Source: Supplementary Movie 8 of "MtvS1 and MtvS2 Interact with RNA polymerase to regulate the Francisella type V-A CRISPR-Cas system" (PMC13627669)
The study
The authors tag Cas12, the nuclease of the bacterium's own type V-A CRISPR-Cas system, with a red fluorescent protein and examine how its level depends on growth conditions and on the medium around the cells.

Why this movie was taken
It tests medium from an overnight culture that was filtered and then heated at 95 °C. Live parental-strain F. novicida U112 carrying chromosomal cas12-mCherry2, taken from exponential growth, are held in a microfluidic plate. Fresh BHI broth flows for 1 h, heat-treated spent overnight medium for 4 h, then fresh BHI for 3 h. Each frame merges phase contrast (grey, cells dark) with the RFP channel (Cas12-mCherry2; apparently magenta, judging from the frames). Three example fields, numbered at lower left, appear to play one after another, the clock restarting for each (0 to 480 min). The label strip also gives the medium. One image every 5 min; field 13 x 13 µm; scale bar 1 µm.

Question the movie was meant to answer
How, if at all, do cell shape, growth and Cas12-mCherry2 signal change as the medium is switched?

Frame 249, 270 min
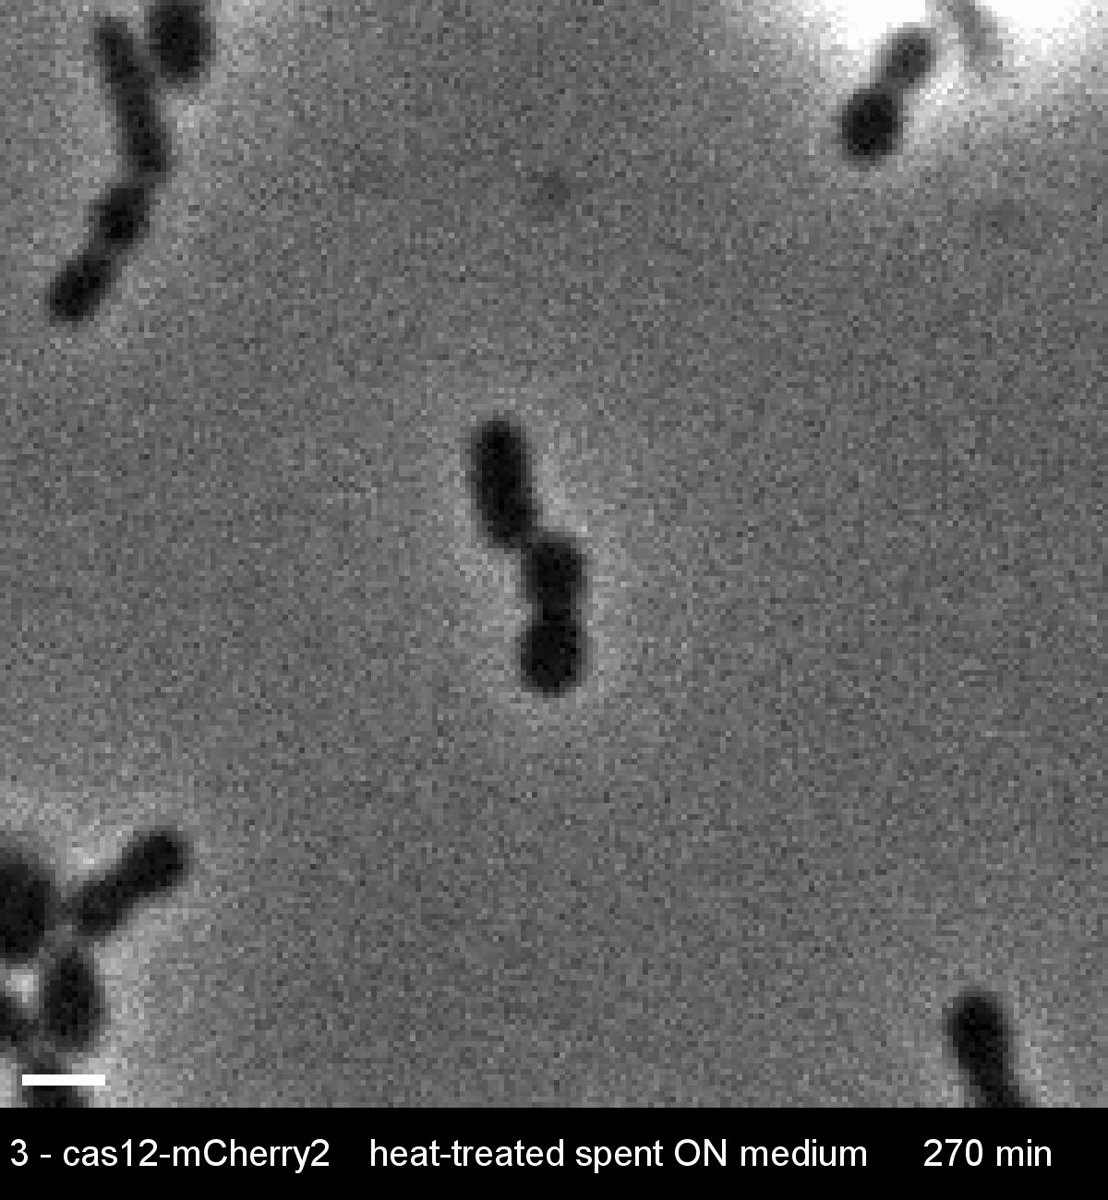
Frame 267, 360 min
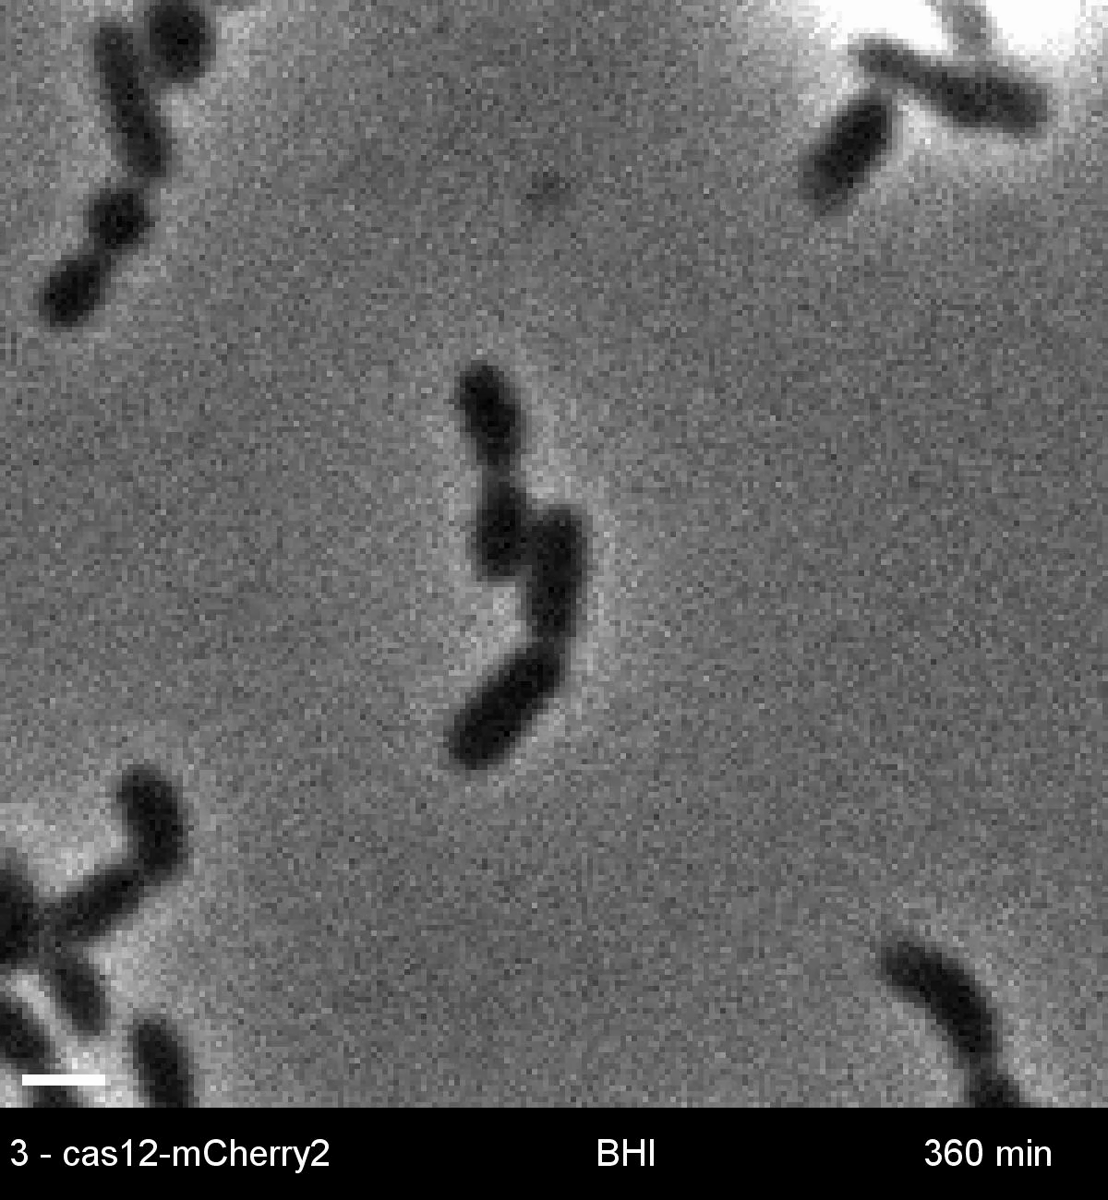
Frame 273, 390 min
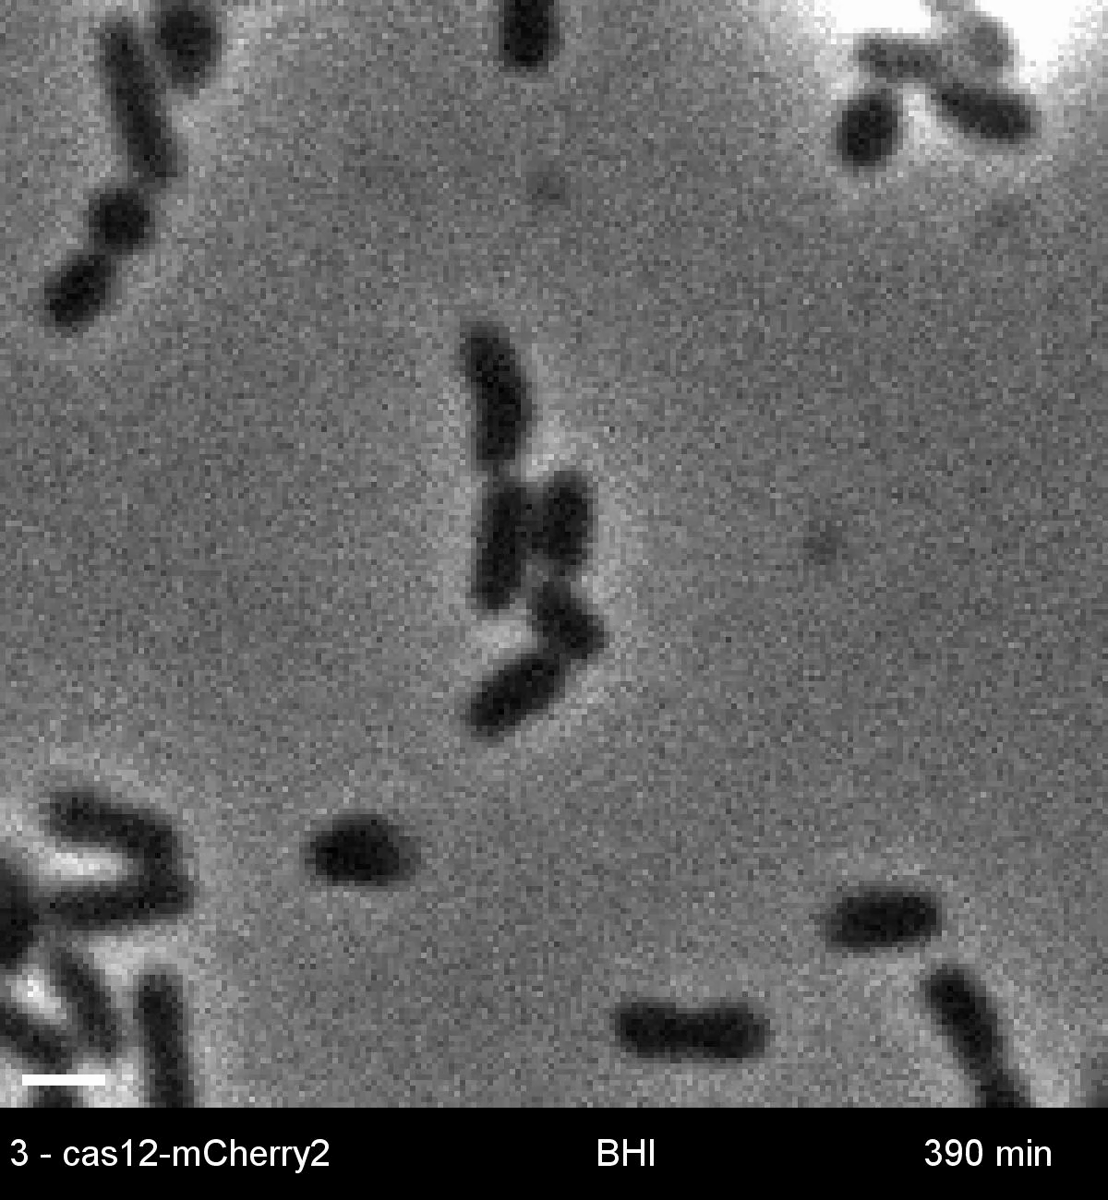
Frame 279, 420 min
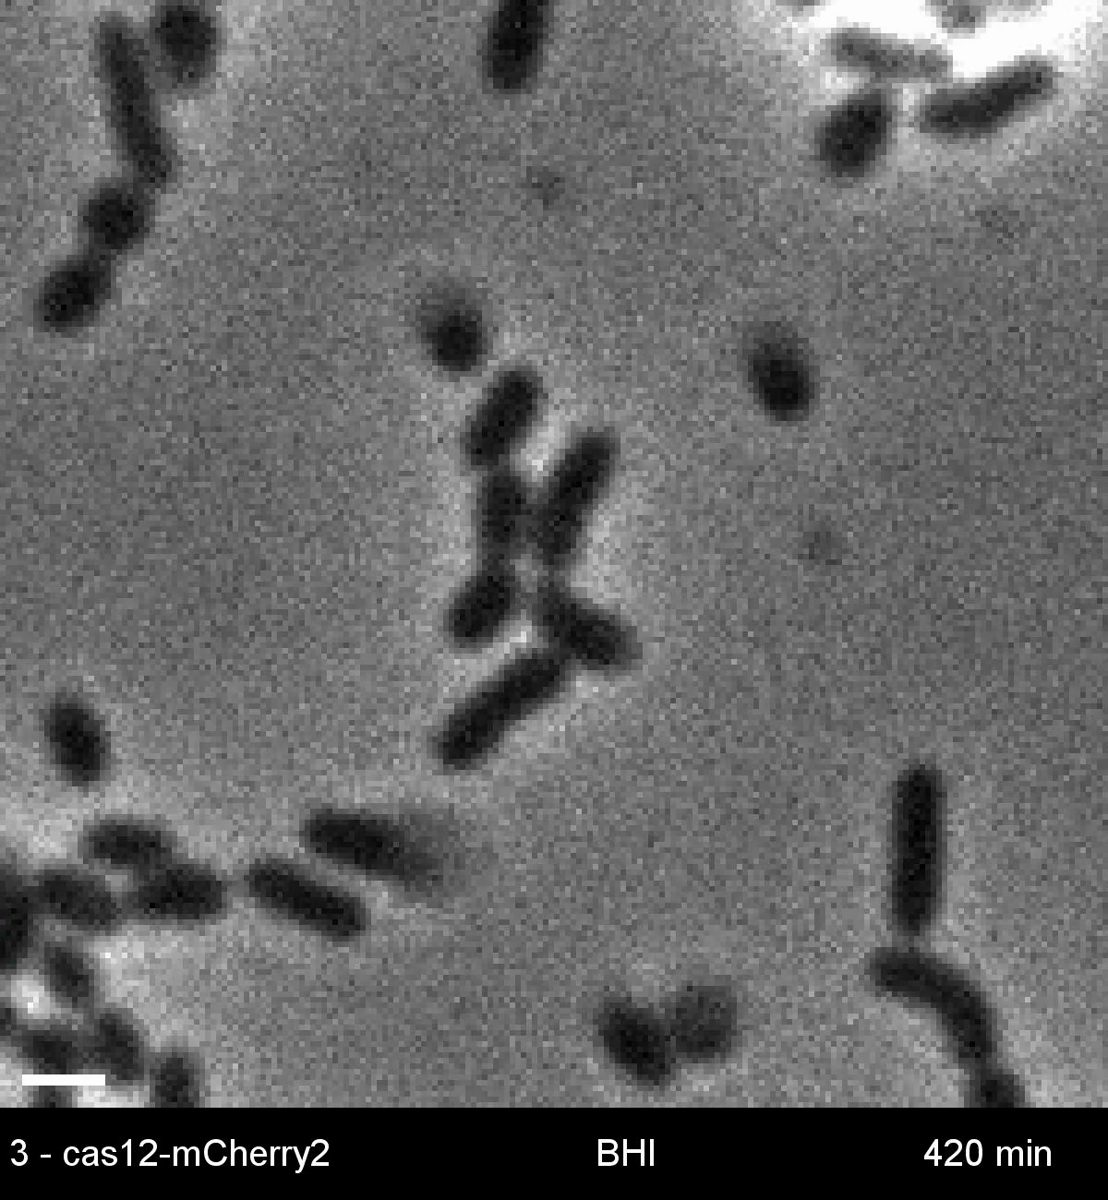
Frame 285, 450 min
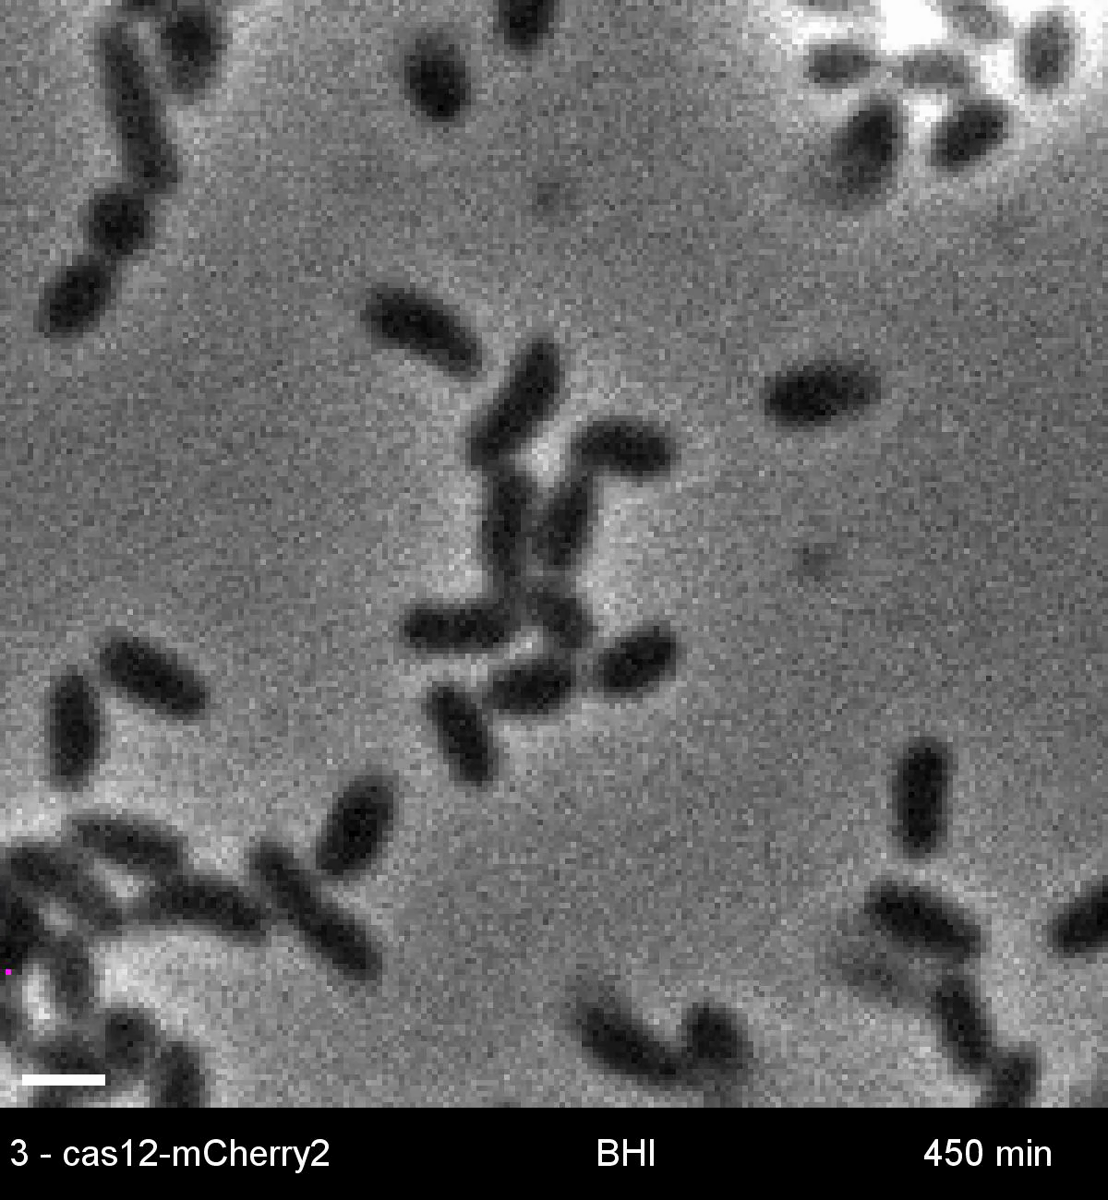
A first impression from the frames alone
A deep midcell notch becomes almost smooth soon after BHI returns, then a hinged pair appears. Seen: at 270 min the lower central cell is a dumbbell of two nearly round lobes. At 310 min, about 10 min into BHI, it is a nearly smooth, bent rod, and by 355-360 min it is two hinged rods. Field 2's upper middle cell likewise has a clear notch at 300 min and a much shallower one at 340 min. The notes read these as continued separation and do not discuss the lost notch. Inference: either an unfinished constriction relaxed or was filled by new wall growth, or finished daughters swelled and pressed their new poles together. True relaxation would mean starved cells can stall in mid-septation and reopen. The lower middle pair in field 2 keeps its notch, so the behaviour is not general.

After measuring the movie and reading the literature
A pinched bacterium briefly smooths before splitting
One dividing bacterium's waist deepened, filled in within ten minutes and later narrowed again near the same place, but this began before fresh broth was labelled as supplied, and a briefer similar event was seen in one cell kept in fresh broth.

The deciding test, whether the pinched cell was one compartment or two, cannot be run: nothing in these movies marks membrane, septum or cytoplasmic exchange. What follows separates what is seen from what is inferred.

Seen: in field 3 the lower central cell narrows at midcell from 0.53 um at 250 min to 0.40 um at 285 min, then fills to 0.46 um at 290 and 0.55 um at 295 min. Two methods and four thresholds agree, and focus is steady. The waist stays near 0.5 um to about 325 min, then narrows again near the same position and the halves hinge apart. One caution: during that hinging the same reading jumps by 0.12 um for one frame, so only the sustained plateau makes the earlier rise convincing.

The link to fresh BHI is not supported. The label changes at 300 min, after the notch has gone, and area rises clearly only from 305-310 min in all three fields, after a 1-3% creep at 280-290 min. The true arrival time of the medium could not be tested; the speckle in the sister movies proved ambiguous.

The second case, in field 2, is an illusion of proportion. Its waist stays at 0.35-0.38 um from 275 to 355 min while one lobe thins from 0.71 to 0.56 um. The lower pair also keeps its waist. So 1 of 3 measured medium-return sequences shows refilling.

A cell that never met spent medium gives a partial parallel. In Movie 2, field 2, a waist of 0.25 um at 40 min reads 0.46 at 45 and 0.37 at 50 min, with thinner lobes, and two plainly separate cells follow 10-15 min later. Unlike field 3, area rose in that step and the filling was brief, so the mechanism may differ; but notch filling by itself does not require starvation. In all, 2 of 9 measured sequences show it.

Inferred: attached daughters, finished or nearly so, rounded up and deepened the notch, then became rod-like and broadened at their touching poles before hinging (about 60%). Lobes widened as the waist fell and thinned as it rose, at nearly constant area, and one Movie 6 pair of distinct cocci comes to look almost continuous. True relaxation remains possible, at about one in five; the long plateau favours it, and the 0.40 um minimum does not discriminate, since two of five BHI divisions settle at similar widths. Projection may contribute, as one side filled first and the pair then bent.

The source paper describes rod-coccus changes; Supplementary Fig. 4d shows these cells only before the event. The nearest opened outside paper, PMC6587636, concerns failed separation in a mutant. With one cell and no marker, interest is low.

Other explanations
(1) Unfinished constriction that relaxed and resumed, about 22%. FOR: sustained waist near 0.5 um to 325 min; area constant as width moves from lobes to waist. AGAINST: no compartment marker; a brief similar event in an unstarved cell shortly before separation. The 0.40 um minimum does not discriminate: of five BHI divisions, three settle at about 0.28-0.37 um but two at about 0.35-0.42.
(2) Rotation, bending or tilt hiding the notch in projection, about 15%, and it may contribute. FOR: at 290 min the notch is lost on the right and kept on the left, and the pair then bends; the same waist reading jumps by 0.12 um during later hinging. AGAINST: no marked shortening (1.97, 2.01, 1.94 um); both lobes thin together. No focus series, so not excluded.
(3) Growth after BHI fills the notch, under 5%. The notch had gone at 295 min, before the label and before clear growth, though area creeps up 1-3% at 280-290 min. Early BHI arrival cannot be tested directly in this movie.
(4) Defocus or threshold artefact, under 3%.

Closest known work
PMC6587636 (opened) is the nearest opened outside paper: an F. novicida slt mutant at pH 6.2 shows enlarged, clumped, apparently fused cells, attributed by its authors to failed daughter separation. Same organism and separation step; differs in being a mutant in still SEM images with no notch filling. Left as new: one wild-type-background cell whose waist was followed re-widening and narrowing again, mechanism unknown.
PMC13627669 (opened, source): the same movie and rod/coccus changes; nothing found on notches.
Search openings only, not opened: PMC4458516 (coordination of septal wall and outer-membrane constriction, E. coli), PMC5533458 (splitting of shared wall by amidases), PMC9719910 (E. coli growth across spent/fresh switches). None reports reversal in its opening. Five searches gave no title or opening on a constriction that reopens and resumes; a limited search.

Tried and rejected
Growth-driven filling: area in all three fields rises clearly too late, apart from a 1-3% creep. Early arrival of BHI: attempted with magenta speckle. Movie 8 has too little. In Movie 5 speckle roughly halves at 305 min but partly recovers by 315, and in Movies 5 and 6 it falls to near zero for one frame at 65 min and comes back, so the dips may be imaging or flow disturbances and do not prove when medium arrived; I withdraw that as evidence. Defocus and threshold: rejected. Field 2 case by bottleneck width: waist constant. Other notched cells at the field 3 edges: no convincing reversal; one lies in a bright halo. Field 1's upper cell simply constricts after the switch. Movie 2 field 2 readings from 55 min at the 45% threshold fail when cells detach and were not used. RFP is almost absent, so it cannot test continuity.

